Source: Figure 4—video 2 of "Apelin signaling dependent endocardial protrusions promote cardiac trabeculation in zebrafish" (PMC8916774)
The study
The authors image living zebrafish embryos and larvae to study how the inner cell layer of the heart (endocardium) and its muscle layer (myocardium) interact while the ventricle forms its inner muscular ridges (trabeculae). They test the role of the signalling peptide Apelin using mutants.

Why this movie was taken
It belongs to a check of general heart function and circulation in apln mutants, alongside measurements of heart rate and ejection fraction. It shows one whole homozygous apln mutant (apln-/-) embryo at 48 hours post-fertilization. A companion movie (Video 1) shows an apln+/+ embryo. This is a single panel that appears to be transmitted light, with no fluorescent marker evident. The genotype comes from the caption and file name; there are no labels in the frames shown. Frame rate, duration, scale and any anaesthetic used for this movie are not stated, so playback may not be in real time.

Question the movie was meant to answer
What does blood circulation look like in an embryo lacking Apelin at this stage?

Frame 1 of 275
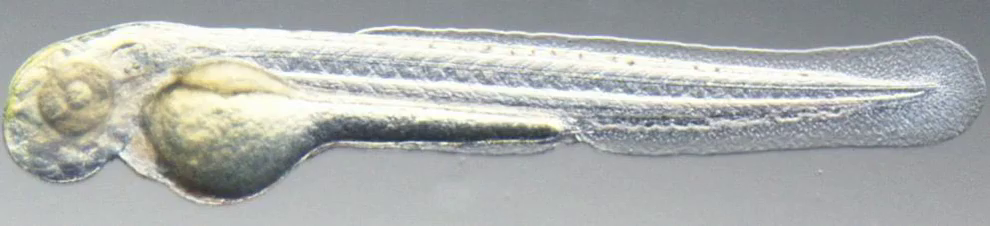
By 48 hours, a zebrafish embryo normally runs a closed circulation on a two-chambered heart. The atrium fills the ventricle, which ejects blood through the aortic arches into the dorsal aorta. Blood turns back in the tail through the caudal vein and its plexus, runs forward in the posterior cardinal vein, then crosses the yolk in the common cardinal veins to the heart. Endocardium lines the myocardium, and trabeculae are only about to form. Apelin is a secreted peptide that signals through Aplnr receptors, which in other work guide endothelial and cardiac cells. The movie asks whether an embryo lacking Apelin can still drive blood around this loop, since poor flow could itself disturb trabeculation.

This mutant has built a well-proportioned body: a straight notochord, segmented muscle, a broad fin fold, and a full yolk with its extension. The tissue around the heart, between head and yolk, shows no gross swelling, so severe heart failure with oedema looks unlikely. Its eye is almost unpigmented, probably because pigment was suppressed for imaging. Behind the cloaca, alternating dark and pale scalloped bands beneath the notochord mark where the caudal artery and vein plexus should run, but a still frame cannot tell lumen from the tissue between lumens. Nor can it show whether blood cells are moving or the heart is beating; later frames must show that.

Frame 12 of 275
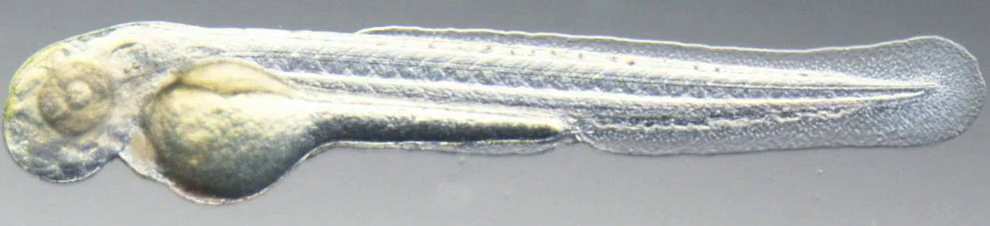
Blood is circulating through this mutant. When a fresh image appears, about every six frames, the contents of narrow tracks change far more than the muscle and fin fold beside them, and the tracks form a vascular tree: the dorsal aorta just under the notochord, the caudal vein channels below it, the posterior cardinal vein, and the common cardinal vein along the lower yolk. In the aorta the pattern of cells steps tailward by about 0.5% of body length per image, while in the main ventral channel of the caudal vein it shifts toward the head. Only moving erythrocytes would shift in opposite directions in neighbouring tubes while the tissue stays still.

In front of the yolk, the dorsal of two adjoining heart regions gains haemoglobin tint and broadens through the interval. This is probably the atrium filling from the common cardinal vein during diastole. The aorta's stepping slows a little over the same period, as expected when its pressure runs down between ventricular strokes.

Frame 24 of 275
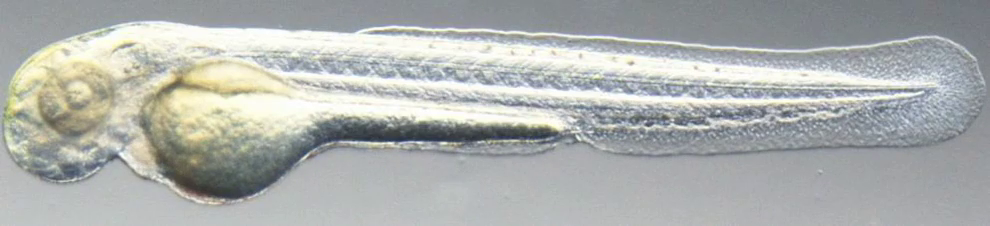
The mutant's atrium contracts and hands its blood to the ventricle. The blood-tinted dorsal chamber starts as a tall, full oval in front of the yolk, shrinks to a rounder pool, and ends pale, while the region just ventral to it takes on deeper tint. That reciprocal exchange is what atrial cardiomyocytes emptying into a relaxed ventricle would produce, and it argues against the whole heart merely swinging, although wall movement must add to it.

Aortic flow supports this reading. While the dorsal chamber empties, blood cells in the aorta creep tailward by only about 0.1–0.4% of body length per image, slower than in the previous interval. If the emptying chamber were the ventricle, the aorta should be speeding up. The caudal vein keeps moving blood toward the head, smoothed by the small vessels between, and blood continues to pass along the lower front of the yolk in the common cardinal vein.

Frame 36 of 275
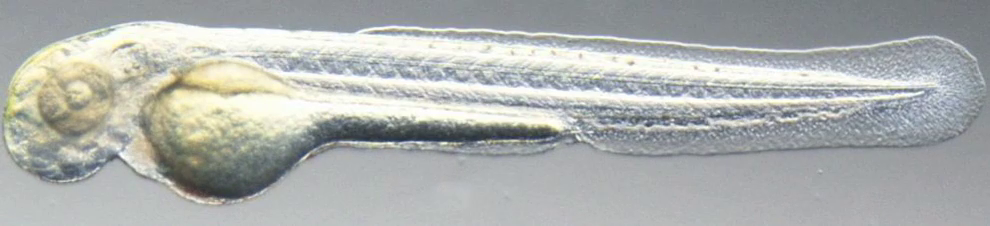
The mutant's ventricle probably ejects now, just after the atrium has emptied. In the dorsal aorta, the cell pattern that crept along and could be matched from image to image is suddenly replaced at each new image, as expected when a systolic surge carries erythrocytes too far to recognise. At the same time the ventral heart region loses the tint it had just received, and the dorsal chamber, probably the atrium, stays pale before beginning to refill. Atrium first and aorta next is the order expected of a working two-chambered heart.

Venous flow does not jump in the same way: cells in the posterior cardinal vein still advance toward the head by about 0.7–1% of body length per image, so the vascular bed damps the pulse. Behind the cloaca, the dark pocket beneath the notochord hardly changes. It lies between two moving venous channels, a dorsal one and a ventral one along the pale scalloped border, so it is probably a tissue island in the caudal vein plexus rather than an open lumen.

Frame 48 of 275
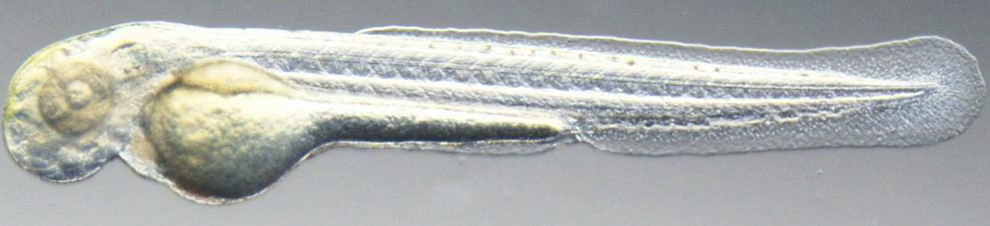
The mutant's atrium refills steadily while the aortic pulse dies away. The dorsal chamber in front of the yolk deepens in haemoglobin tint at each new image, with no emptying between, so this is one long filling phase fed by the common cardinal vein. Head and yolk hold still, and the ventral region, probably the ventricle, stays comparatively pale after ejecting.

In the tail, the dorsal aorta has come down from its surge far enough for cells to be followed again. They step tailward by roughly 0.9% and then 0.6% of body length per image. That falling speed is diastolic run-off: the ventricle has stopped ejecting and the arterial tree is draining into the veins. The caudal vein and posterior cardinal vein continue to carry blood toward the head. Slow atrial filling alongside decelerating aortic flow is the normal relation between the two ends of the loop.

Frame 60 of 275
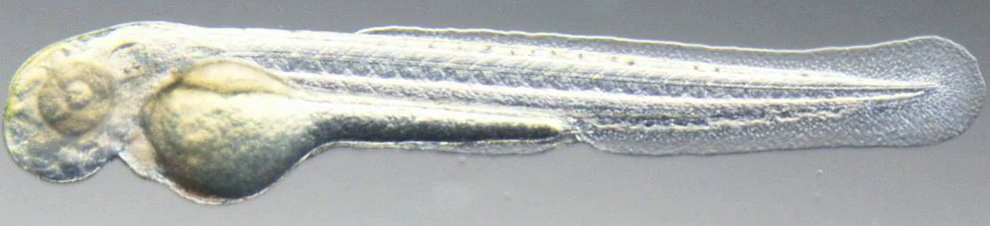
The mutant's atrium reaches its fullest state and then contracts. The dorsal chamber gains tint up to the last image, then loses much of it in a single step, with faint bands left across it, while the ventral region darkens. Atrial cardiomyocytes shortening together and sending erythrocytes into the ventricle explain both changes; the bands may be remaining blood or folded wall.

Aortic cells slow through the interval, from about 0.4% to 0.3% of body length per image, so the arterial pulse is at its weakest just as the atrium fires. This is the same order as in the previous beat, about 40 frames earlier. The filling phase is longer than the emptying phase, which takes only one or two images. The caudal vein continues to return blood toward the head, and blood cells move along the lower yolk in the common cardinal vein.

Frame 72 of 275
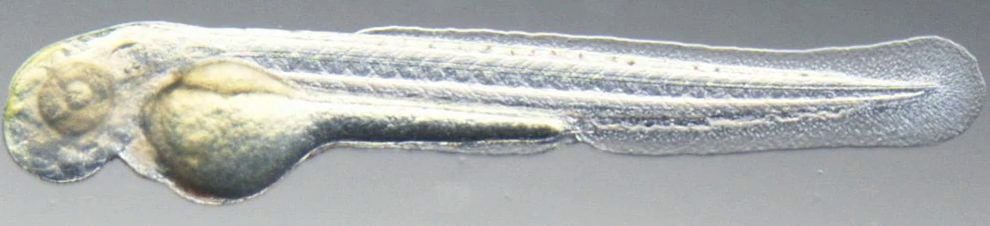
The mutant's cycle passes from atrial emptying to ventricular ejection. The dorsal chamber stays pale through most of the interval and only begins to regain tint at the last image, while the tint in the ventral region fades. In the dorsal aorta, cells first creep tailward by about 0.3% of body length, then the pattern is replaced wholesale, as a new systolic surge would do.

The vessels can be told apart by what moves. The aorta is the track immediately beneath the notochord, moving tailward. The dark band lower down, at the edge of the scalloped pockets, borders the dorsal channel of the caudal vein, which moves toward the head, and the pale scalloped line below the pockets is its ventral channel, also headward. The pockets keep their outline because they are probably tissue between these two channels. Two venous channels side by side are expected of a plexus still being remodelled into a single caudal vein.

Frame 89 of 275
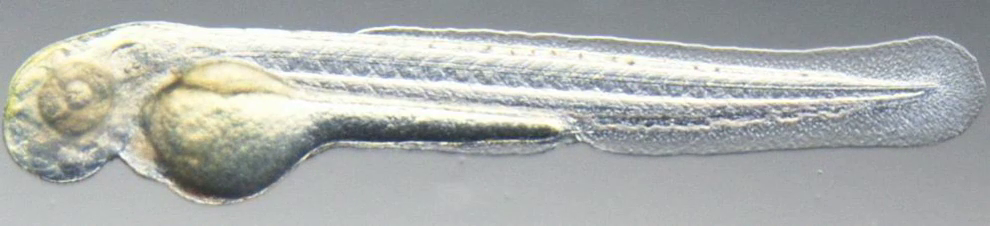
The mutant's tail vessels are carrying blood. Farther toward the tail tip, the contents of the band beneath the notochord are replaced at each new image, several times more strongly than the grain of the fin fold, while the vessel borders stay in register. Early in the interval the aortic pattern cannot be matched between images, as expected in a systolic surge. It then shifts tailward by about 1% of body length in one image. The caudal vein below moves the opposite way, so blood is reaching the tail and coming back.

At the heart, the dorsal chamber, probably the atrium, is slowly gaining tint, which fits filling while the ventricle ejects and then relaxes. The filling is gradual and no emptying interrupts it. The vessel walls neither widen nor collapse, and no growing clump of cells appears, so blood is not pooling in this stretch.

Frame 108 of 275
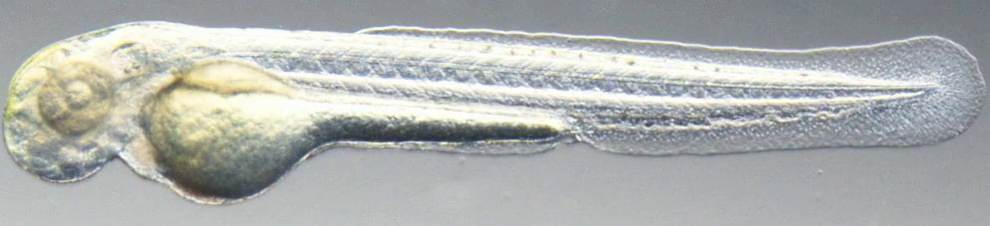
The mutant completes the late part of another cardiac cycle. The dorsal chamber against the yolk, probably the atrium, deepens in tint and broadens as erythrocytes enter. It holds briefly, then pales, losing blood colour dorsally first while tint persists and deepens ventrally, in what is probably the ventricle. By the end it is just starting to refill. The uneven loss is therefore best read as blood crossing from one chamber into the next, with some wall movement added.

The dorsal aorta follows in order. Cells slow from about 0.6% to 0.3% of body length per image while the atrium fills and contracts, and then the pattern becomes unmatchable as the next surge arrives. The caudal vein and common cardinal vein continue to move blood toward the heart. The body wall below the heart keeps its contour throughout, so the chambers change volume within a pericardial space that shows no gross swelling.

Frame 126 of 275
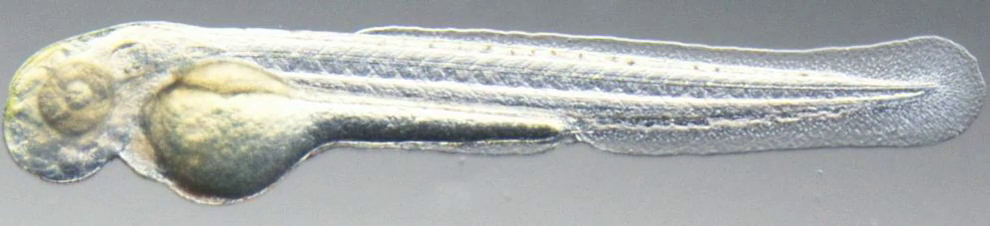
The mutant's aortic surge subsides while its atrium refills. Midway along the tail, blood cells in the dorsal aorta at first move too far between images to be matched, and by the end step tailward by about 0.7% of body length. Below them the channels of the caudal vein carry blood headward around dark islands of tissue that stay fixed, along with the notch where the channels join. The intersegmental vessels between the muscle blocks also change contents about three times more than the muscle beside them, so blood is passing through some of these side branches as well as the main loop.

In front of the yolk, the dorsal chamber gains tint steadily from its emptied state and shows no contraction. This is the long filling phase, fed by venous return. No vessel collapses, swells or collects a growing mass of erythrocytes, so there is no sign of pooling.

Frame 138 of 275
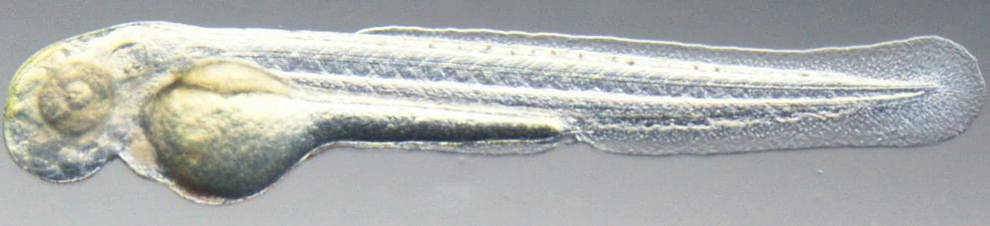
The mutant's atrium tops up and begins its next contraction. The dorsal chamber in front of the yolk enters the interval already moderately tinted, becomes a compact, deeply tinted oval, then starts to lose colour at the last image. Head, yolk and body wall hold their positions, so the cause is probably erythrocytes arriving from the common cardinal vein and then, at the end, atrial muscle beginning to push them onward; the ventral region starts to darken at that moment.

In the dorsal aorta, cells step tailward by about 0.4% of body length per image, the slow flow of late diastole. The caudal vein and posterior cardinal vein carry blood toward the head, the vein keeping about 1% of body length per image even while the aorta is slow. Return flow that outlasts the arterial pulse is what keeps the atrium filling.

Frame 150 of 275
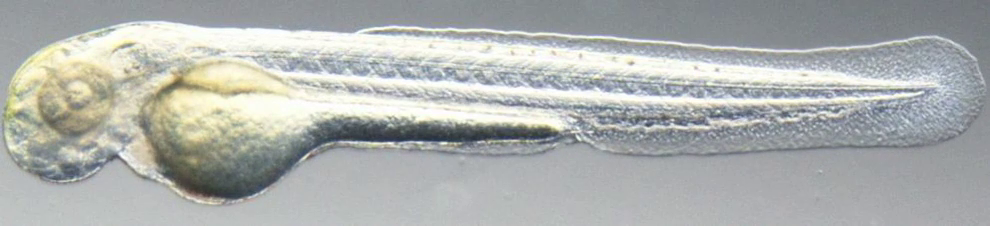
The mutant's atrium finishes emptying and the ventricle takes the blood on. The dorsal chamber loses tint over two images, paling dorsally and toward the head first, while the ventral region becomes more tinted than before and then fades at the end. Blood passing from atrium to ventricle, and then out, accounts for all three changes; a simple tilt of the heart would not so readily produce the order.

Aortic flow fits. During the emptying, cells barely move, by about 0.1–0.3% of body length per image. Once the dorsal chamber is pale the aortic pattern is replaced abruptly, so ejection has probably begun. This delay between the chambers is expected from slow conduction through the atrioventricular canal. The caudal vein keeps returning blood, and the common cardinal vein along the lower yolk stays active, ready for the next filling.

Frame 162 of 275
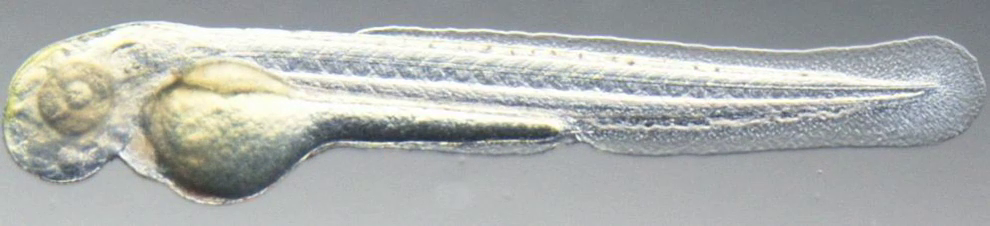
The mutant's heart is between strokes on the atrial side while the aorta carries its pulse. The dorsal chamber beside the yolk begins pale and regains some tint only at the end. In the dorsal aorta the cell pattern is replaced from one image to the next, too fast to match, as expected of systolic flow. Just behind the cloaca, the two channels of the caudal vein keep converging into the posterior cardinal vein and moving blood toward the head, and no mass of erythrocytes builds up at this junction. Venous return is therefore open here, not blocked. The dark pocket between the channels stays fixed, as tissue would.

The trunk and tail muscle also stay still, with no twitch or bend. At 48 hours zebrafish can swim when touched, so this embryo is either resting or anaesthetised. The latter would matter, because anaesthetic can slow the heart independently of Apelin loss.

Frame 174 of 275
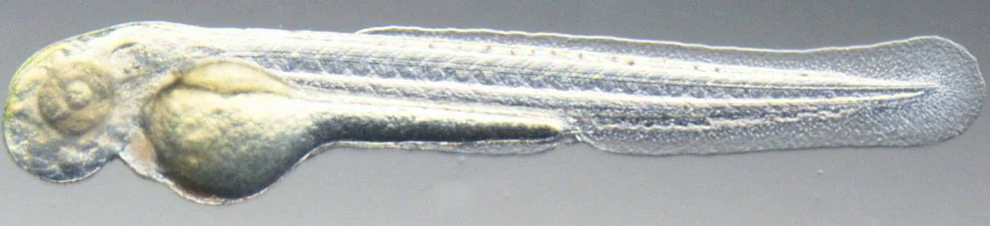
The mutant's atrium fills through this interval. The dorsal chamber against the yolk gains tint at each image and finishes as a compact, deeply tinted oval, while the eye, yolk and body wall stay in place. Erythrocytes entering from the common cardinal vein during diastole explain this.

Toward the tail tip, the dorsal aorta turns back into the caudal vein, and blood is moving through the turn: contents change strongly in the aorta just under the notochord and in the braided channels below it, out to where they meet, and much less in the fin fold and notochord. Along the aorta leading to the turn, cells step tailward by about 0.4% of body length per image, a late-diastolic pace, while the ventral vein channel behind the cloaca flows toward the head. Blood therefore reaches the far end of the loop and returns. No vessel there widens or collapses.

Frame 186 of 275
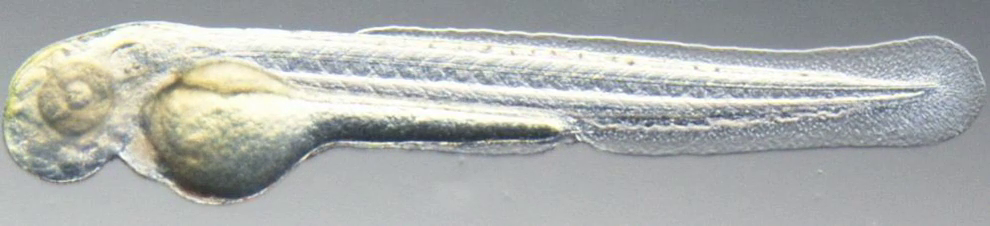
The mutant's atrium gives up its blood in one abrupt step. The dorsal chamber against the yolk is full and deeply tinted at first, then pale about midway, and has begun to regain tint by the end. Elsewhere in this movie emptying is spread over two images and the refill comes later, so here the heart jumps from full to already refilling. The aorta jumps too, passing from slow late-diastolic flow straight to unmatchable, surge-like contents. Because both ends of the system skip together, a short gap in the recording is more likely than an early or unusually fast beat, though a premature beat cannot be strictly excluded.

Behind the cloaca, the contents of the aorta and of both caudal vein channels change several times more than the fin fold, so blood is still flowing there. The scalloped pockets between the channels stay put, and no cells collect.

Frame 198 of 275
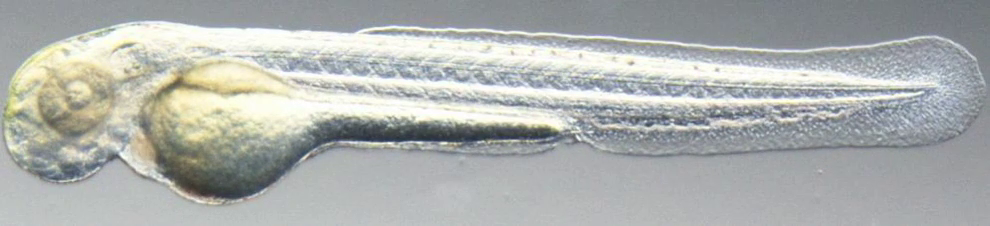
The mutant's atrium refills without interruption and ends clearly outlined and full. The dorsal chamber against the yolk begins with a faint, diffuse tint, deepens at the next image, and forms a warm, sharply bounded oval at the last. Erythrocytes entering a relaxed atrium would both thicken the blood in the light path and round out the wall, whereas a simple swing of the heart would explain the deeper colour less well.

Meanwhile the dorsal aorta slows after its surge, and its cells step tailward by about 0.5–0.6% of body length per image. The vein channels keep carrying blood toward the head, and cells move along the lower yolk in the common cardinal vein, which supplies the filling seen here. The pericardial contour stays flat while the chamber expands, so venous return is received without gross oedema.

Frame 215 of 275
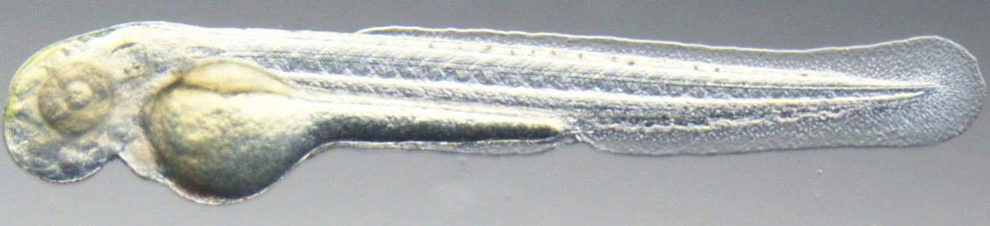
The mutant's atrium passes from full to emptied. The dorsal chamber against the yolk first holds its tall, blood-tinted oval, becomes rounder with a compact core of colour, and ends distinctly paler, while the region ventral to it takes on tint. Atrial contraction reshaping the chamber and sending erythrocytes into the ventricle explains this sequence. The outline stays broad, probably because the neighbouring ventricle swells in the same space as it fills.

The dorsal aorta slows at the same time, from about 0.5% to 0.1–0.2% of body length per image, so arterial flow nearly stalls as the atrium empties. It does not reverse. Because the aortic slowing is smooth from image to image and repeats with the chamber's cycle, the images follow each beat closely enough to show its stages in order. The caudal vein still moves blood toward the head, and the pericardial contour stays flat.

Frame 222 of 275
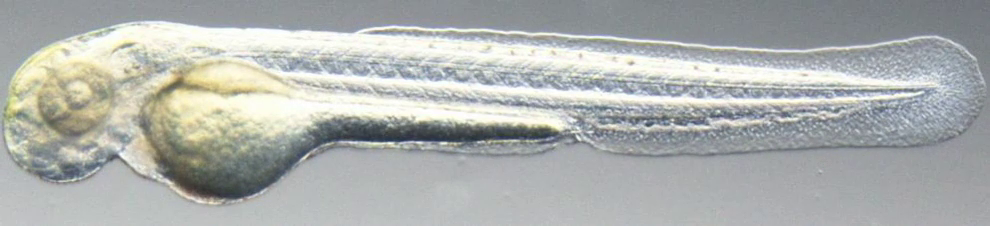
The mutant's ventricle probably begins to eject in this short interval. The dorsal chamber, probably the atrium, stays pale and emptied, and the tint that had moved into the ventral region fades. In the dorsal aorta, cells that had been nearly still first move tailward by about 0.3–0.5% of body length, and then their pattern is replaced altogether at the next image, as a systolic surge would do.

Behind the cloaca, the dorsal and ventral channels of the caudal vein go on carrying blood toward the head on either side of the fixed dark pocket. The fin fold and even the empty water change slightly in texture at each new image, but the vessel contents change about six times more, so compression does not explain the movement. The flat pericardial contour and the absence of a growing mass of blood cells in the tail argue against congestion.

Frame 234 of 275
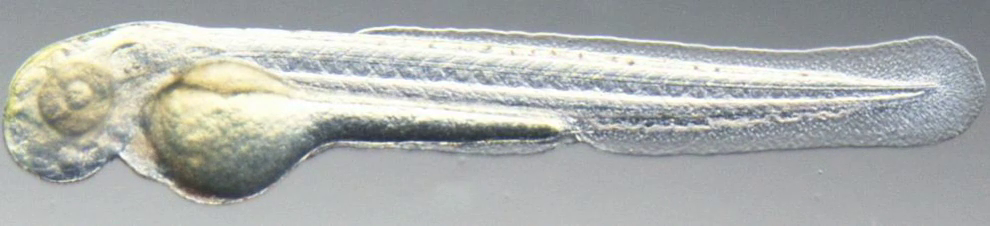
The mutant's aortic pulse falls away and its atrium starts to refill. In the dorsal aorta, cells at first move too far between images to match, then step tailward by about 0.6% of body length. In front of the yolk, the dorsal chamber is pale for most of the interval and slightly more tinted at the end, the start of filling from the common cardinal vein.

Behind the cloaca, the dark pocket keeps the same outline it has had since early in the movie, while blood moves headward through the channels above and below it. A trapped clump of erythrocytes is therefore unlikely, and a fixed island of stroma and endothelium between two venous lumens fits better. In wild-type embryos of this age, paired branches of the plexus carry comparable flow before one is pruned (PMC8318303). The pericardial contour stays flat, so the mutant still shows no gross oedema or loss of venous inflow.

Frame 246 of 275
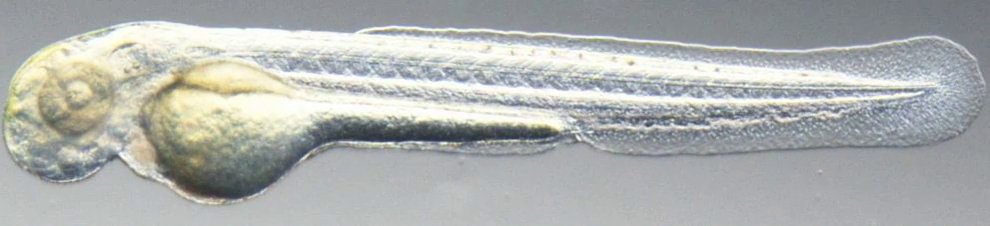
The mutant's atrium fills and then just begins to contract. The dorsal chamber against the yolk starts with a faint tint, becomes a compact, deeply tinted oval, and gives up a little colour at the last image as the region below it darkens. The order is filling first, then the onset of emptying, within a single beat, as venous blood arrives from the common cardinal vein and atrial muscle then starts to pass it on.

The dorsal aorta is in its slow phase, with cells stepping tailward by about 0.5% and then 0.3% of body length per image. The caudal vein channels and the posterior cardinal vein keep moving blood toward the head at the same time. The dark pocket behind the cloaca neither moves nor enlarges, which fits fixed tissue between the venous channels, and the flat pericardial contour still gives no sign of gross oedema.

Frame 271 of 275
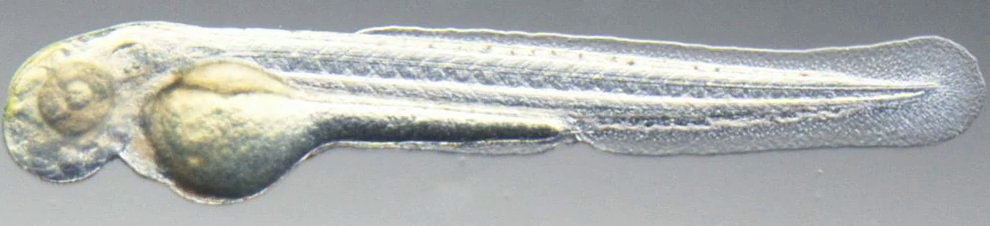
The mutant's heart is still cycling near the end of the movie. The dorsal chamber against the yolk, probably the atrium, begins well filled, empties as tint moves into the ventral region, stays pale while the aorta surges, and then gains tint again to the end, so the movie finishes in a refilling phase. The dorsal aorta creeps tailward before the surge, becomes unmatchable during it, and then steps tailward by about 0.8% of body length. The ventral caudal vein channel carries blood headward throughout.

Overall, this embryo lacking Apelin drives blood round a complete loop: atrium to ventricle, pulsatile aortic flow to the tail, and steadier return through the caudal, posterior cardinal and common cardinal veins, without gross oedema or pooling. Apelin is therefore not needed simply to start or sustain circulation at this stage. Whether rate or stroke volume is fully normal needs timed measurements and comparison with apln+/+ siblings.

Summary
In this apln mutant, blood runs round a complete loop. The dorsal heart chamber, probably the atrium, gains haemoglobin tint over four or five images and loses it within one or two, about every 40 frames. It is fullest near frames 12–17, 54–59, 90–95, 132–137, 174–179, 198–209 and 240–245, and palest near 24–29, 66–71, 102–107, 144–155, 210–215 and 252–257. As it pales, the region ventral to it, probably the ventricle, darkens. Aortic flow is slowest during that transfer and surges just after. In the aorta, cells step tailward by about 0.1–1% of body length per image, too far to match during the surge. The caudal and posterior cardinal veins run headward more steadily, and cells also move in the common cardinal vein and some intersegmental vessels. The caudal vein has two channels with fixed dark tissue islands between them. A skip near frame 180 affects heart and aorta together, so it is probably a recording gap. Each image is held for about six frames and the frame rate is not stated, so times are frame numbers only.

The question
The movie answers it well for this embryo: without Apelin, circulation at 48 hours is present, pulsatile in the aorta, correctly directed, and complete from heart to tail tip and back, with no gross oedema or pooling. The apln+/+ companion shows the same main vessels and directions. Its beat spans about 3 images against 6–7 here, and its cells step farther per image. A slower image capture could explain both, so neither heart rate nor speed can be compared. Stroke volume is not shown, and one embryo cannot exclude a milder defect.

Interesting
1. The heart works as two chambers in sequence without Apelin. In other work, losing Aplnr or its early ligand Elabela (Apela/Toddler) disrupts early heart formation, and Apelin does not appear to be the ligand at that step (PMC4859801). Apela may therefore cover it here. The working heart is fairly certain, the explanation a guess. Test: remove Apela after gastrulation, alone and in apln mutants.

2. Since this mutant has pulsatile flow, any trabeculation defect in apln mutants need not come from absent circulation. Confidence is moderate, because a smaller change in wall stress would not show here. Test: measure stroke volume and wall shear in mutants and siblings, then ask whether restoring Apelin in endocardium alone rescues trabeculae.

3. The mutant perfuses paired caudal vein channels and several intersegmental vessels. Single loss of Apelin or Apela signalling genes is reported to give mild sprouting phenotypes, with additive effects (PMC7567607), and paired plexus branches carry comparable flow at 48 hours before one is pruned (PMC8318303). The perfusion is fairly certain; normal calibre and pruning are not shown. Test: follow an endothelial reporter with labelled erythrocytes from 44 to 72 hours in both genotypes.

